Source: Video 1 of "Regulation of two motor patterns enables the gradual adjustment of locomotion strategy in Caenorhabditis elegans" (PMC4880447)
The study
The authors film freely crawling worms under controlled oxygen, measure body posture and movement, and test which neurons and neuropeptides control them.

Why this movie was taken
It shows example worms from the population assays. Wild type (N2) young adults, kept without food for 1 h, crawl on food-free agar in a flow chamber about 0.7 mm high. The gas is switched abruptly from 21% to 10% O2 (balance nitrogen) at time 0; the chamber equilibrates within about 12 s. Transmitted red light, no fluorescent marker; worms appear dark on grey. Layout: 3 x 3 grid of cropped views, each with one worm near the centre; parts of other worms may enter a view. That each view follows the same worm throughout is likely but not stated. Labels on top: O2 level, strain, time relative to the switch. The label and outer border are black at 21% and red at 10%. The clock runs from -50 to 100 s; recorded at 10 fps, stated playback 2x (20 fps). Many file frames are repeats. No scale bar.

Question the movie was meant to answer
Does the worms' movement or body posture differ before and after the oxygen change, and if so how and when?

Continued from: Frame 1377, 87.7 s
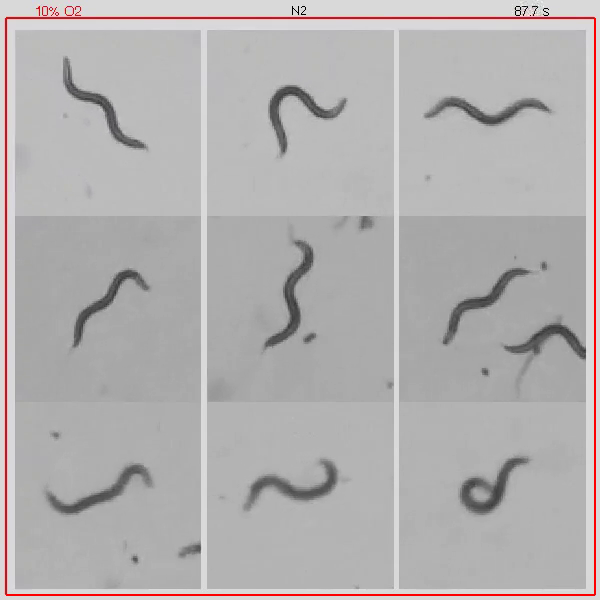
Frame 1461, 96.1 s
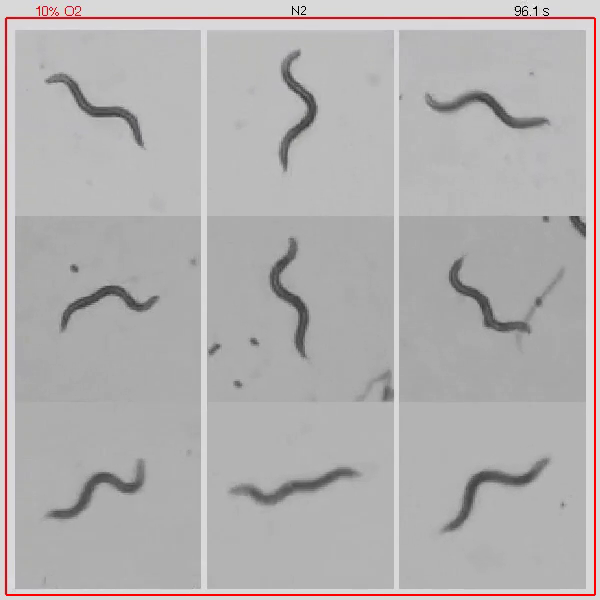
By 96 s at 10% oxygen, shared slowing has given way to a split: some motor circuits drive runs at baseline pace, and others do not. The top-right worm passes agar specks at about 4 s per body length, and the top-left and top-middle worms also carry waves as fast as before the switch. The middle-left worm needs about 6 s per length, against 4 before, and the middle worm about 7 s. The middle-right and bottom worms remain slowest, with the bottom-left at roughly 14 s per length. This may be partial adaptation, a difference between recordings or ordinary fluctuation; nine worms cannot decide.

Turning still works. The bottom-right worm remains looped until about 89.2 s but is an open S with one hooked end by 90.4 s. The middle-right worm hooks its head at 91.9 s, and the bend passes along the body by 94.6 s, swinging it onto a new heading without a closed coil. The bottom-middle worm, after its long loop, shows the uncoupling most plainly: its head keeps bending while its trunk wave nearly stalls and flattens to shallow ripples, probably through weak drive to the body.

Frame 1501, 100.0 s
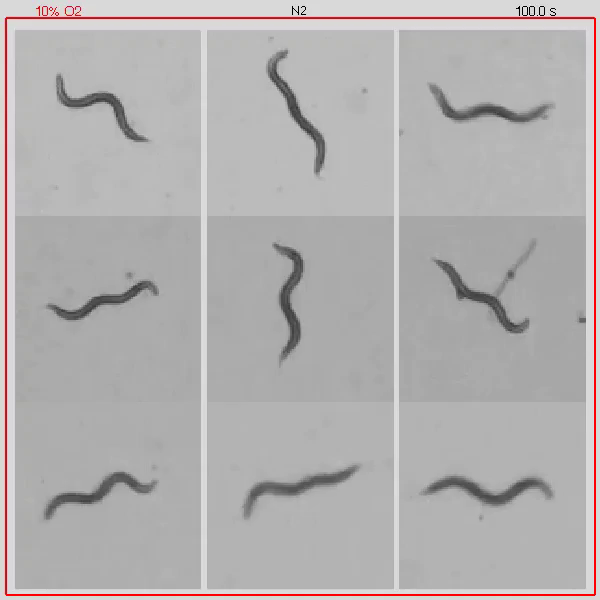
At the end of the record, still at 10% oxygen, no worm is coiled, but drive remains uneven. The top-left and top-right worms keep waves of about 0.24-0.33 body lengths per second. The middle worm holds its run at about 7 s per body length, and the middle-left is similar. The bottom-right worm swings its head aside and the trunk follows, advancing past a speck at roughly 7 s per length. The middle-right worm needs twice as long, and its head hooks at the finish.

Bend distribution differs too: the bottom-middle worm bends its head while its shallow trunk wave almost stops, and the top-middle worm slows at the last with a hooked head and a long, nearly straight mid-body. These are steering bends superimposed on a weakened wave, though the last may be transient.

Overall, falling oxygen brought an abrupt slowing of the body wave in all nine worms, while head bending slowed much less. Trunk speed then recovered gradually and unevenly, with reversals and turns preserved. That suggests sensory modulation of forward motor drive rather than muscle failure, but nine worms and no constant-21% control cannot exclude drift for the later changes.

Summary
Each worm crawls by passing a muscle-driven bending wave along its body. Known circuits set its direction, speed and turns, and oxygen-sensing neurons (URX, AQR, PQR, BAG) can modulate them.

At 21% oxygen, from -50 to 0 s, the worms alternated runs, with body waves of about 0.25-0.3 body lengths per second, with reversals of about 1-4 s that fed most steep turns. Four worms closed coils: bottom-middle (about -30 s), top-right (-19 s), middle-left (-14 s) and middle-right (-4 s), all after reversals.

After the switch the body wave fell to half or less in all nine worms between about 3 and 5 s, and averaged under 0.1 body lengths per second until about 17 s. Heads kept swinging over nearly still trunks. Trunk speed then rose slowly, to about 0.19 by 80-96 s: the three top-row worms regained baseline pace and the others did not. Reversals continued throughout. Closed turns returned from about 53 s, and the bottom-middle worm stayed looped from about 56 to 85 s.

Muscle and wave generation thus kept working. Lower oxygen most likely reduced forward drive to the trunk more than head steering or reversal, through sensory modulation.

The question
Yes for movement, and for how posture changes over time. The travelling wave slowed abruptly in every worm 3-5 s after the switch, before full equilibration, and recovered only partly and unevenly by 100 s.

Bending was redistributed in time. Before the switch, head bending was about 1.6 times faster than mid-body bending; at 4-20 s it was nearly 3 times faster, and at 80-100 s still 1.9 times. Head bends were therefore superimposed on a slow or stalled trunk wave. Bend depth changed less: mid-body curvature dipped slightly at 4-20 s and then returned. Single frames show this poorly, because baseline worms also hook, as at -17.9 s; examples are the top-middle worm at 4-16 s and the bottom-middle worm at 91-100 s. Without a constant-21% control, the common, abrupt onset is the best evidence that the switch is the cause; a gas-flow effect is not excluded.

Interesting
1. At 10% oxygen the heads kept bending while trunk waves stalled. Head steering and body propulsion may be controlled separately. Confidence is high for the observation, low for the mechanism. Candidates from other work are the DVA peptide NLP-12, which acts on SMD head motor neurons (PMC8626090), and AVK, which receives oxygen and proprioceptive information and limits body bending through FLP-1 (PMC11532408). Calcium imaging of head and B-type motor neurons, with these peptides removed, would test it.

2. The bottom-middle worm held a loop for about 29 s, while its baseline coil opened within about 3 s. The switch from turning to forward propagation may have lapsed, although a snag is possible. Confidence is low from one event. Coil durations in many worms at constant 21% and after the switch, with RIV, SMD and AVB imaging, would test it.

3. Reversals kept much of their speed (about 0.2-0.35 body lengths per second in many after 20 s) when forward crawling was halved, and most steep turns began with one. The top-left (62 s) and bottom-middle (56 s) worms coiled without backing. Lower oxygen may weaken forward command selectively, and turning may have a second, direct entry route. Confidence is moderate. Imaging AVA and AVB across the switch, and silencing AVA, which should spare only the direct route, would test it.

